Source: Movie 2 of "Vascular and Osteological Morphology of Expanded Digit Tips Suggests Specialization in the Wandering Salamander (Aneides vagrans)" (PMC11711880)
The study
The authors examine the blood vessels and bones of the square-shaped toe tips of this tree-climbing salamander, using stained sections of preserved toes and close-up video of the toes of living, wild-caught animals. Climbing salamanders of this genus have long been known to have large blood sinuses in their toe tips.

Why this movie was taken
It is a ventral view of the toe of a live, unrestrained salamander standing on a clear acrylic platform, filmed with a macro lens. No stain or label is used: red is blood seen through the translucent skin. The toe tip is at the top of the frame. In general, trials used a horizontal or vertical platform and hind-foot toes, and recording ran until the animal stepped and the toe left the view; which platform angle and toe apply here is not stated. Filming was in real time, but the playback speed, any looping or reversal, and the scale of this clip are not given.

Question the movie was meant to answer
How is blood distributed within the toe tip, and does its amount or position change over time?

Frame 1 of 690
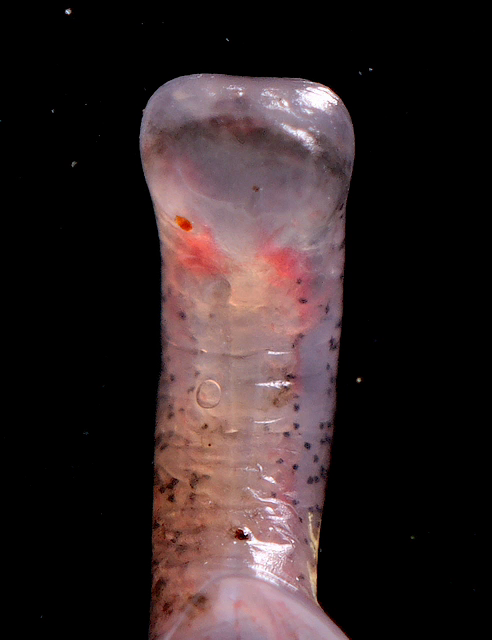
The toe of this wandering salamander ends in a square, translucent pad. Blood sinuses, known to be large in this genus's toe tips, lie under the skin around the terminal bone, probably fed and drained by vessels running along the sides of the digit. Wandering salamanders are lungless plethodontids, so their thin, moist skin also exchanges gas with blood close to the surface. Haemoglobin provides the contrast: redness reports how much blood lies near the ventral surface, though not its pressure or flow speed. The sinus volume should depend on the balance of arterial inflow, venous outflow and pressure on the pad, whether from contact with the platform or from the tendons and tissues within. The movie asks whether that volume changes while the animal stands.

At present the pad holds little visible blood. Its broad centre is pale grey, with only a faint blush on one side and a trace of red toward the tip. Blood is instead concentrated in two patches at the pad's base, either side of the pale midline, and a thin red streak along one flank of the digit is probably a vessel. Contact may be squeezing the pad empty, or inflow may be restricted; one frame cannot separate these. The dark specks along the flanks are mostly skin melanophores.

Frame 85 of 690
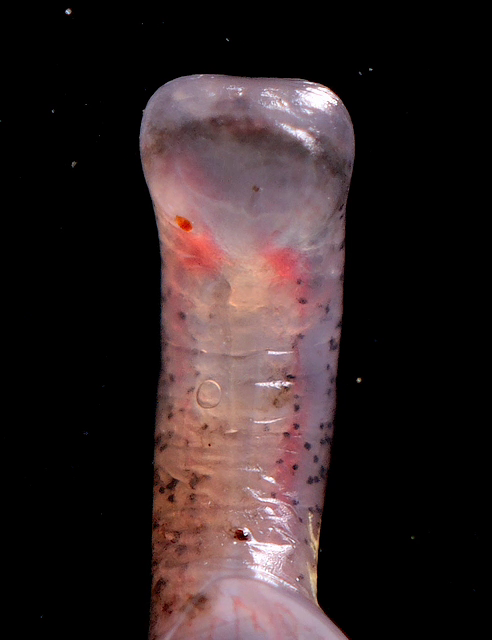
The pad's filling has barely begun while the salamander holds the toe still. The faint blush along one side deepens slightly and steadily, while the broad centre and the opposite side do not visibly gain. The toe's outline does not change, so no visible step or bend moves this blood.

The clearer change is in the vessel along the flank opposite the blush. It fills as a front advancing from the foot toward the pad: the stretch nearest the foot reddens first, and the stretch just behind the pad is still pale. The rise is steady, with no obvious pulse. On the other flank, just behind the pad, denser streaks of blood travel the same way, at about a hundredth of the toe's width per frame. Both flanks therefore carry blood toward the pad, at least in these stretches, which suggests supply routes, though arteries cannot be identified by sight.

Both basal patches persist, but they are not simply stagnant pools. Through the patch opposite the blush, irregularities in redness move away from the tip, so it is probably part of a return route. A pale pad may thus still be perfused, with contact pressure or high resistance keeping its blood volume small.

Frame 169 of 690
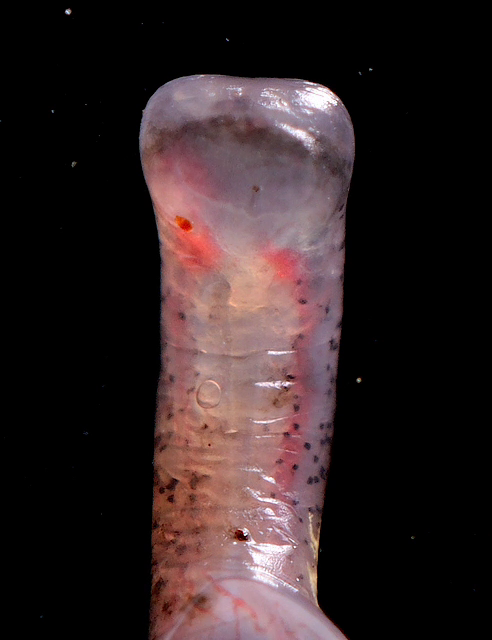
Blood is now clearly collecting in the pad, but only along one side. The faint blush there deepens gradually and spreads a little toward the tip and inward, while the pad's centre stays pale and the opposite side turns slightly paler. The sinus therefore fills unevenly, perhaps because contact pressure is lower along that edge or because the blood spaces there open more readily.

Blood also increases farther down the toe. The front in the vessel on the side opposite the blush has advanced farther from the foot toward the pad, the other flank reddens slightly, and fine branching vessels in the skin at the toe's base stand out more clearly. Because the pale tissue of the shaft keeps its tone, a lighting change is unlikely. A front coming from the foot points to more blood reaching the toe, perhaps through vessels opening upstream, although slower drainage could add to it.

The toe's outline stays fixed, so no visible movement drives the filling, though a small change in load or tendon tension could go unseen. The basal patch beside the blush keeps its redness and the other fades only slightly, so the patches are not simply emptying into the pad.

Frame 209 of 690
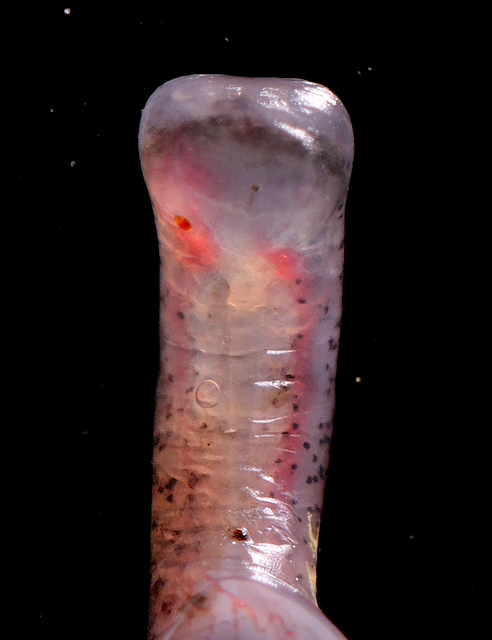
The pad's blood space continues to fill slowly along the same side. The blush there is slightly deeper and reaches a little farther inward, with the gain spread through the interval, but the centre and opposite side remain pale. Blood has not spread freely across the pad, so the sinus is probably partitioned, or still pressed closed over most of its area. Contact pressure and tissue structure cannot be told apart here.

The vessels along the digit also hold more blood. The filling front on the flank opposite the blush has now come close behind the pad, and the other flank is redder too, so the supply path is filling along with the pad's edge. The pad on that opposite side has not yet gained, so reaching the pad's base is not by itself enough to fill it. Both basal patches keep about the same redness, which leaves little room for the blush to come from them by local transfer. The toe still holds its posture, which leaves changes in vessel tone, venous outflow or unseen loading as candidate causes.

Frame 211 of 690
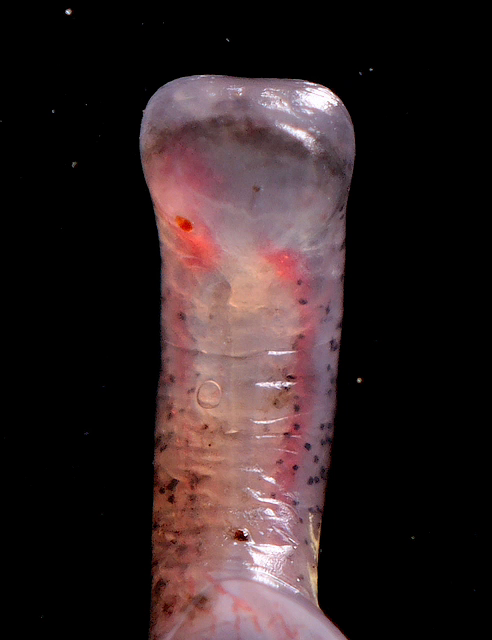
Blood distribution in the toe did not visibly change over these two frames. The blush along one side of the pad keeps its extent and inner edge, the centre and opposite side stay pale, and both basal patches and flank vessels hold about the same amount of blood. The patches look slightly crisper, but so does the surrounding skin, so this is not evidence of added blood.

The toe has not stepped or slid either: it shifts very slightly together with the specks around it, which points to movement of the view rather than of the digit. The partial filling therefore holds steady over this short interval, with no sudden surge or emptying. That fits the gradual filling seen earlier, but the interval is too brief to tell whether inflow has paused or is simply too slow to register, or to test for a heartbeat rhythm.

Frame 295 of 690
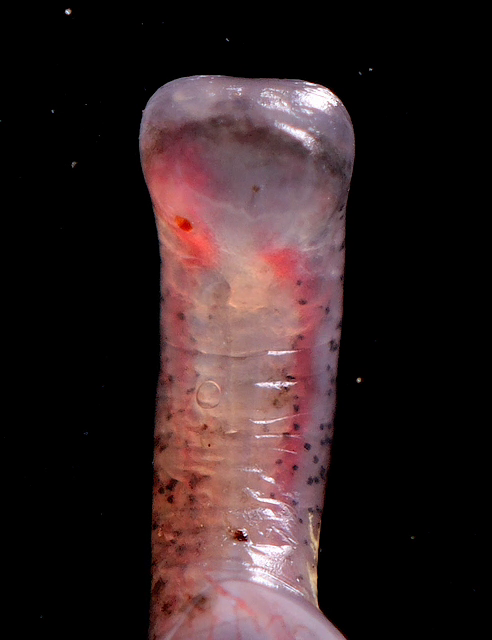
The pad keeps gaining blood while the toe holds its posture. Along the side that filled first, the blush deepens strongly and spreads modestly inward and toward the tip, with most of the deepening in the first half of the interval. As that rise slows, the other side begins: a faint pink tinge appears late near the opposite edge, while the centre stays mostly grey.

The basal patch on that opposite side also broadens and reddens, mainly in the second half, and the flank vessel on that side looks fuller along its whole visible length. Both pad and base therefore gain blood, which argues against simple transfer from the basal patches. More inflow than outflow fits better. Denser streaks of blood still travel toward the pad along both flanks, and faster per frame than before on the side that filled first, so rising supply is likely; restricted venous drainage or unseen easing of contact pressure could help. The slow, cumulative rise without clear pulses suggests a compliant blood space filling over many frames, still unevenly, as partitioning or local compression would produce.

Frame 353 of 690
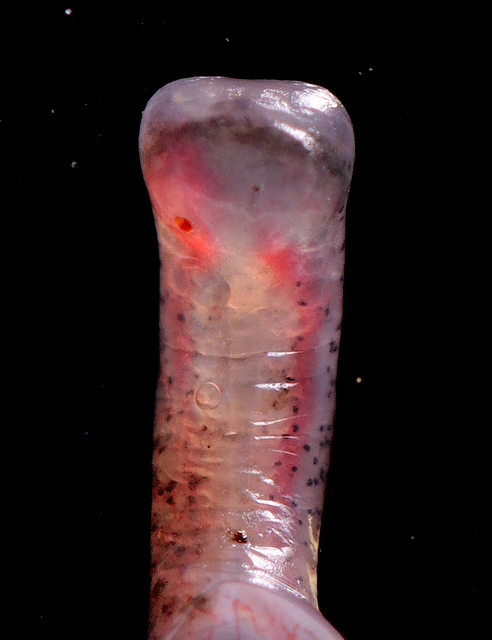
The blood space is still filling slowly, and the side that lagged now joins in more clearly. Its basal patch reddens and gains a faint, diffuse extension toward the pad, building from early in the interval and a little more slowly later. On the leading side, the blush deepens and merges more continuously with its own basal patch, while its inner edge advances only a little and the pad's centre stays grey.

The redness of the lagging patch grows toward the pad, but the blood within it still streams the other way, away from the tip. The extension is therefore probably a return channel widening as more blood passes through the tip, rather than blood entering the pad there. The flanks still carry blood toward the pad and stay full, so the pad is not gaining blood by visibly emptying them. Inflow along the flanks and return through the basal patch would explain this, with the central region still compressed or harder to open. The toe barely shifts until the last frames, when the shaft starts to draw back slightly; vessel tone, venous outflow or subtle unloading remain possible drivers.

The compact orange-red spot at the pad's base stays fixed as blood redistributes; it is possibly an embedded mite larva, known from other plethodontids, rather than pooled blood.

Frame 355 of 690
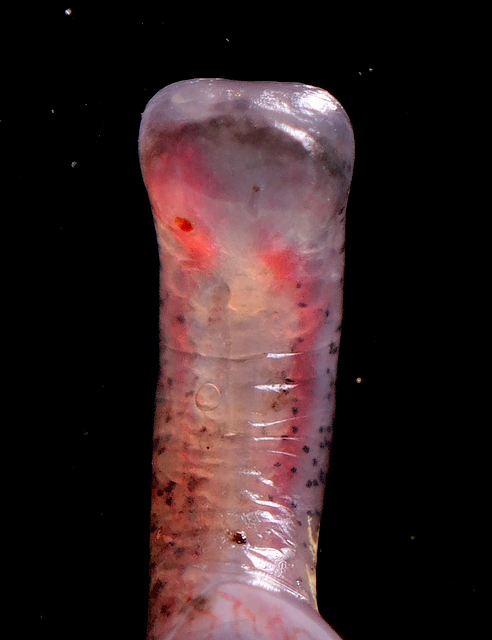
The salamander gives its toe a small tug while the blood stays as it was. The tip's distal margin and the creases and pigment marks of the shaft draw back slightly toward the foot, completing a movement that had just started, while the mark in the pad and the surrounding specks stay put. The digit itself is therefore moving behind a planted pad. A small change in tendon tension or in the pull of the foot would do this, although neither can be seen.

Blood has not responded visibly. The leading side's blush keeps its extent and its continuity with the basal patch, the lagging side's faint extension neither advances nor retreats, and the pad's centre stays grey. Small differences in redness along the flank vessels are no larger than frame-to-frame variation, so they do not show a pulse. The sinus remains partly filled and uneven, with any continuing inflow too slow to register over so short a time.

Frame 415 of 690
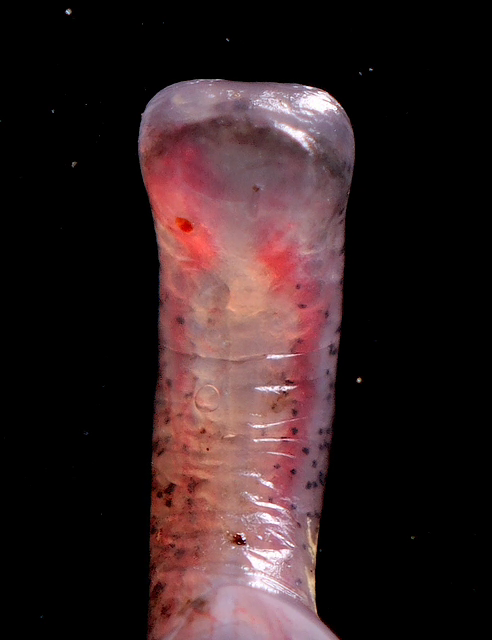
The lagging side of the pad is now gaining blood more definitely. Its basal patch reddens and its streaky extension reaches farther into the pad, building up over the interval and clearest in its second half. Separate streaks suggest several small channels or spaces between tissue strands rather than one advancing front, though skin texture could also break up the colour. Blood in this region still moves mainly away from the tip, so these are probably return channels widening with the flow. The leading side deepens only slightly and its inner edge creeps toward the still-grey centre, so that side may be nearing the volume its local pressure and tissue stiffness allow.

The supply has quickened. On the leading side's flank, just behind the pad, streaks of denser blood travel toward the pad about three times as fast per frame as before frame 209, and the flank vessels stay full. Greater inflow therefore fits better than transfer from the digit.

The shaft and tip margin hold the position they took in the small tug at frame 355, with only a slight further creep toward the foot. At the toe's base the rounded pale tissue shifts slightly and its fine vessels become less distinct; the foot may be adjusting its posture there, or the vessels blanching, and defocus could contribute. No link to the pad's filling is established.

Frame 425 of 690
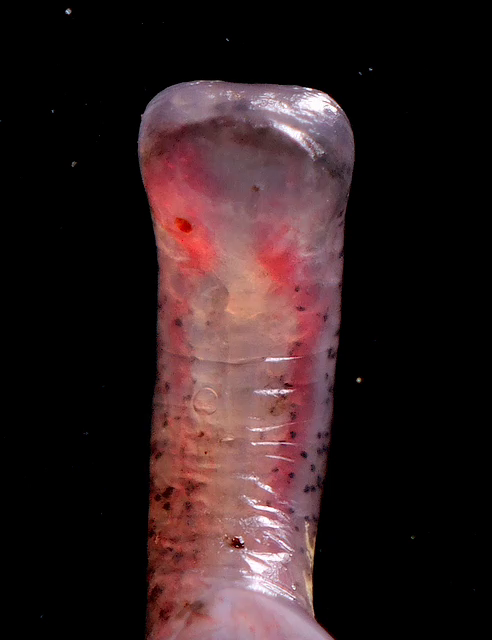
The salamander is probably adjusting the load or tension on its toe, but the blood in the pad has not yet responded clearly. The digit's skin creases and pigment marks draw back slightly toward the foot and a little sideways, building up over the interval. The shift is largest near the toe's base and very small at the pad, while the surrounding specks stay fixed, so the digit is moving rather than the view. The pad is therefore staying nearly in place as the shaft behind it extends or tilts slightly, perhaps pulled by the foot or limb. This supports the postural adjustment suggested at frame 415.

Both sides of the pad keep their partial filling, and the centre remains mostly grey. Any extra redness in the basal patches or flank vessels is too slight to count as a surge. Such a small tug has evidently not emptied the sinus, though a delayed response remains possible.

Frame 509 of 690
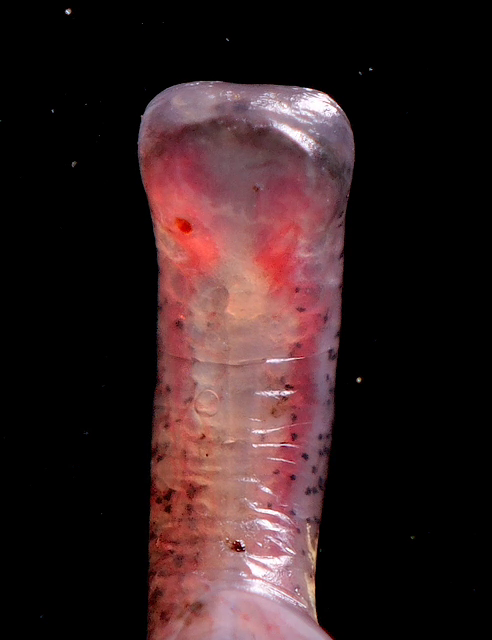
The lagging side of the pad is now filling as a true blush, so blood occupies both flanks of the tip around a narrowing grey centre. Its basal patch brightens and the streaks beyond it merge into a diffuse pink area reaching well toward the tip, building gradually over the interval without a visible pulse. Blood there has probably passed from a few channels into wider, connected spaces. The leading side gains less, its colour mostly creeping inward, which still fits a region nearer its local volume limit. The centre may resist longest because bone or firm tissue lies close beneath the skin, or because contact presses it there.

The shaft's creases and marks draw slightly farther toward the foot, most at the base, while the pad's marks stay put. The salamander is thus probably still tensing or unloading the digit as the pad fills. Easing contact pressure could help blood enter, but filling began before this movement was evident, so it cannot be the sole demonstrated cause. The flank vessels remain full, again favouring net inflow over local transfer.

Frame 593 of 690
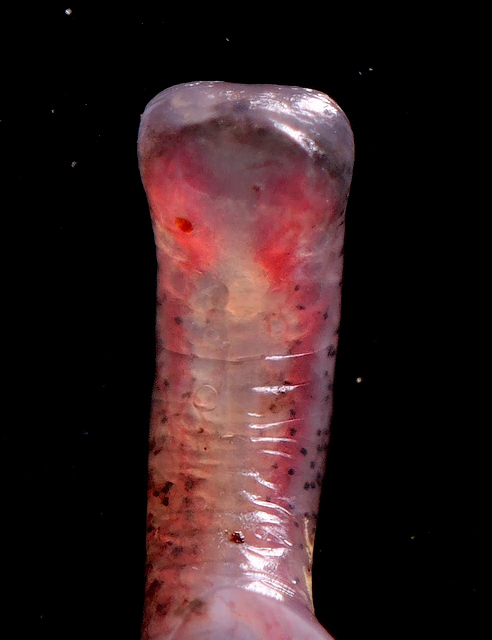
Both sides of the pad are still gaining blood, now through a reversal in how the shaft is moving. The lagging side's blush spreads outward and toward the tip, becoming more continuous, while the leading side deepens only modestly. The grey centre persists, so bone, firm tissue or contact pressure probably still limits filling there. The basal patch on the lagging side reddens further and the other holds steady, while both flank vessels remain full, so the pad is not filling at the expense of its base. Net inflow still exceeds outflow, though the rise flattens toward the end.

The shaft holds nearly still at first. Its creases and marks then move toward the tip in small steps, fastest at the end and most strongly near the foot, where the digit also shifts sideways. The pad's marks stay in place. The salamander is probably moving its foot or flexing the digit behind a planted pad, perhaps preparing to step. This reverses the earlier drawback, so a steady unloading of the digit now looks less likely as the sole driver of filling, although pad pressure remains unmeasured.

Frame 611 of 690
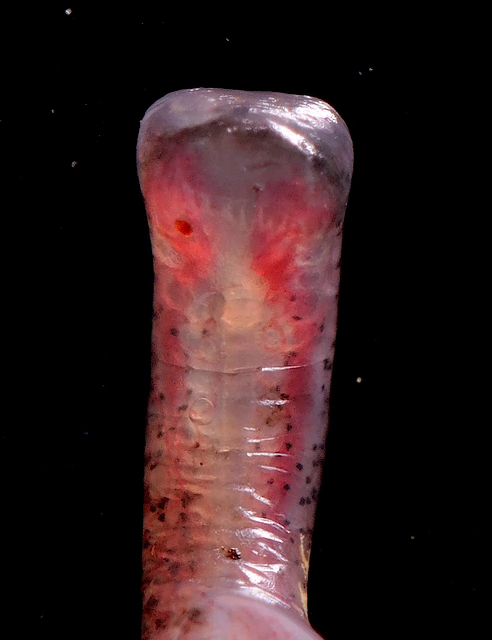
The salamander is now pulling the shaft back toward the foot, again reversing its movement, and the long filling of the pad turns into a partial blanching. The shaft's creases and pigment marks draw back and slightly sideways, fastest in the middle of the interval. The distal margin also retracts progressively, but the marks on the pad barely move. The tip is therefore probably tilting or being tensioned around a still-planted pad, perhaps before release, although the step itself has not occurred.

Both blushes pale, and the strongly reddened area shrinks by almost a third on the side opposite the orange-red spot and by about a tenth on the spot's side. Meanwhile the basal patches and flank vessels redden. The pull therefore probably squeezes some blood out of the pad and back toward its base, rather than draining the whole toe. Fine pale streaks also appear in and beside the grey centre and break up the blush. They are probably pleats in the epidermis, like those that another toe tip of this species forms and loses as it moves in a companion film; taut connective strands could look similar. Folding or thicker skin over the sinus could hide some blood as well, so not all of the paling need be lost volume.

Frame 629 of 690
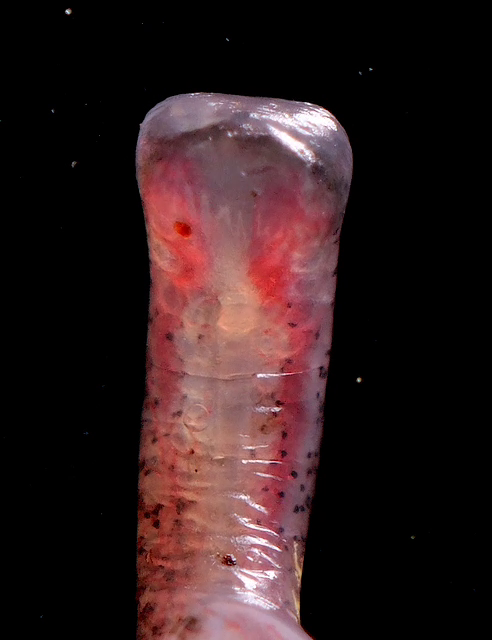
The salamander keeps drawing the shaft back toward the foot, and the pad itself now begins to give way. The creases and pigment marks of the shaft slide back and sideways gradually. The pad's marks hold until the last few frames, then shift toward the foot together with the distal margin. The mark near the pad's centre moves more than the orange-red spot at its side, so the pad skin is probably shearing or starting to slip unevenly rather than sliding as one piece. This strengthens the idea of preparation for a step, but the toe has not clearly left the surface.

The pad keeps losing redness as this tension builds, though it is far from empty. The blush on the orange-red spot's side pales most in this interval, the opposite side less, and the basal patches, which had gained before, now fade slightly too while the flank vessels stay full. Blood is therefore probably leaving the tip as well as shifting within it, although stretched or folded skin could mask some. On the side opposite the spot, the blush looks slightly smoother late on and its pale streaks less distinct, perhaps because pleats or strands relax there, though altered skin contact could look similar.

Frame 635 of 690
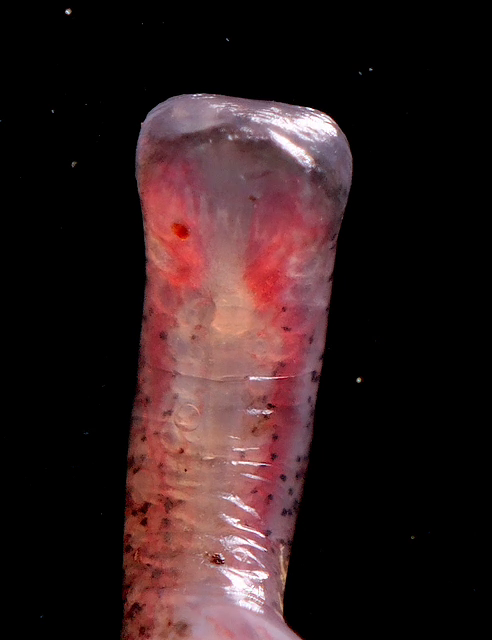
The salamander is now swinging its digit sideways around a pad that still holds most of its grip, probably because the foot or limb behind is rotating before a step. The creases and pigment marks of the shaft shift increasingly toward the foot end, quickest in the middle of the interval, while the pad moves sideways only slightly. The lengthwise pull has almost stopped at the toe's base, yet the pad's central mark and the creases just behind the pad still edge toward the foot. The pad skin is therefore probably creeping or recoiling after being stretched, and the central mark again outpaces the orange-red spot, which supports uneven shear over whole-pad release.

Blood stays in the pad through this bending: both lateral blushes, the basal patches and the flank vessels remain red. Fine pale streaks sharpen along the grey centre's margin on the orange-red spot's side, possibly strands or folds tightened by the shear and displacing blood locally. Neither drainage nor a fresh surge is evident.

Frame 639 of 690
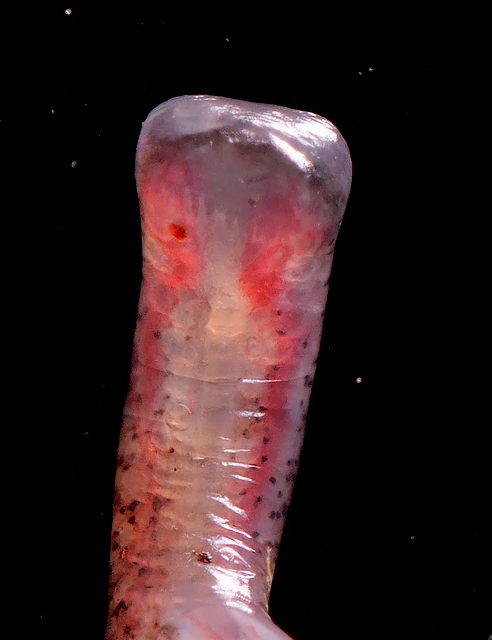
The salamander keeps swinging its digit sideways around a pad that still grips. The shaft's creases and pigment marks sweep in the same direction as before, farthest at the toe's base and progressively less toward the tip, so the foot is probably still rotating while the pad acts as a pivot. The sweep at the base is quickest at the start and then slows, with almost no lengthwise pull there.

The pad's central mark moves slightly farther toward the foot than the orange-red spot, so its skin is still shearing or creeping unevenly, and no whole-pad release is visible. Pale streaks lengthen slightly beside the grey centre, consistent with skin pleats or connective strands drawn taut in the pad, though altered skin contact could also reveal them.

The blush opposite the spot pales by about a tenth in area and the basal patches fade slightly, while the spot's side nearly holds. Bending and shear are therefore still pressing a little blood out of the pad, or hiding it under folded skin, without emptying it. Both blushes, the basal patches and the flank vessels remain red, and no new surge appears.

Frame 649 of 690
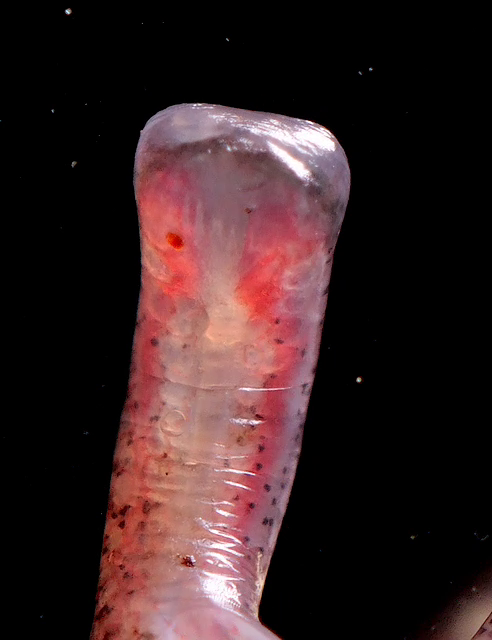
The salamander's pad now loses its hold and slides back toward the foot. At first only the shaft keeps swinging sideways while the pad stays nearly planted. In the last few frames the orange-red spot, the central mark and the distal margin move back together at increasing speed, so the uneven shear has given way to whole-pad slip. The pad retreats farther than the toe's base, which suggests the digit is flexing or its skin is shortening. Another body part, probably a neighbouring digit, comes into view beside the toe, which fits the whole foot repositioning, but the toe has not visibly lifted off.

The pad keeps part of its blood as grip fails, but does not refill. Both blushes are slightly paler than at the start of the interval, a little more so opposite the orange-red spot, and the basal patches fade further, the opposite one looking more spread out. Slipping has thus not let blood rush back, as a sudden drop in contact pressure might have done, so the pad is probably still pressed or stretched. Tilting skin could also alter the redness. The grey centre persists.

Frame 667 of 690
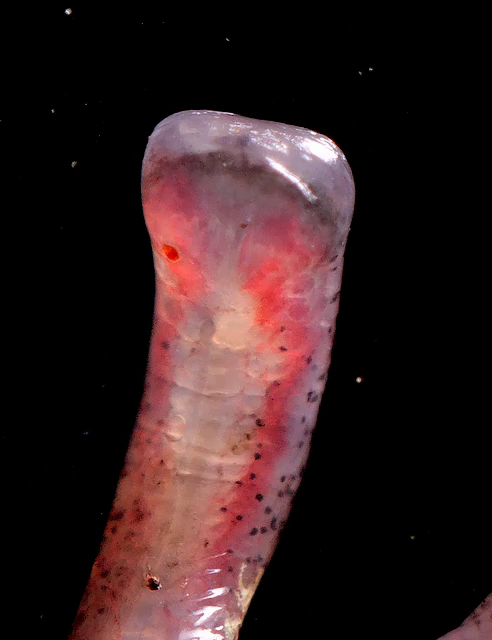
The salamander's pad stops slipping almost at once, holds briefly, then begins to roll about the digit's long axis. After the initial slide, its marks stay nearly fixed while the toe's base sweeps sideways; friction has probably re-engaged. In the last few frames the orange-red spot nears its own margin and more of the pigmented opposite flank turns into view, as the shaft bends and its base pulls back toward the foot. One pad edge may be starting to peel before a step, but lift-off is not visible.

Blood stays in the pad throughout. As the roll begins, the blush on the spot's side becomes smoother and reaches closer to the tip, while the pale streaks beside the grey centre fade. Folds or strands may be slackening and contact pressure easing, letting blood spread, although the changed viewing angle could deepen the redness too. The opposite blush, both basal patches and the grey centre persist, so there is no whole-pad drainage or sudden flooding.

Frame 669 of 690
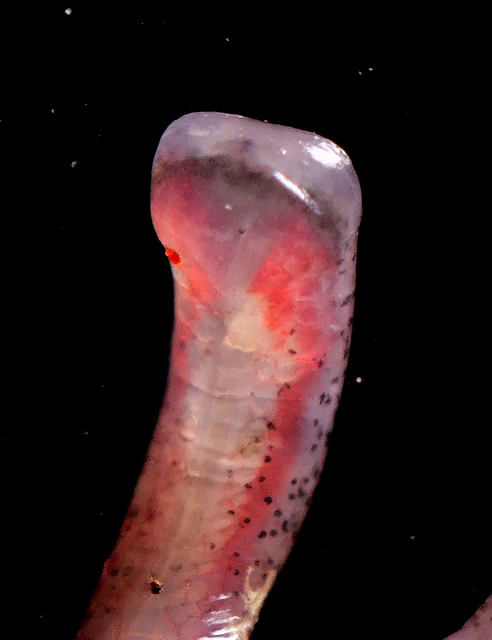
The salamander rolls its toe further about the long axis, and the pad's blood spreads into a broader blush. Almost all of the change comes in the first of the two frames; little follows, though a repeated frame could produce that apparent stop. The orange-red spot now sits on the toe's margin and the central mark shifts the same way, while the shaft's pigment marks move the other way and the neck behind the pad bends in sharply. The pad skin has probably lost much of its grip and is peeling from the spot's side, although lift-off itself is still not distinguishable.

On the side opposite the spot, the blush brightens and broadens toward the tip, fed continuously from its basal patch. The grey centre narrows and turns pinker, its pale streaks fading. Falling contact pressure would let the compliant sinus refill this fast, but rotation also turns more blood-rich tissue toward the lens, so added volume is not proven. The flank vessel stays full, with no sign of drainage.

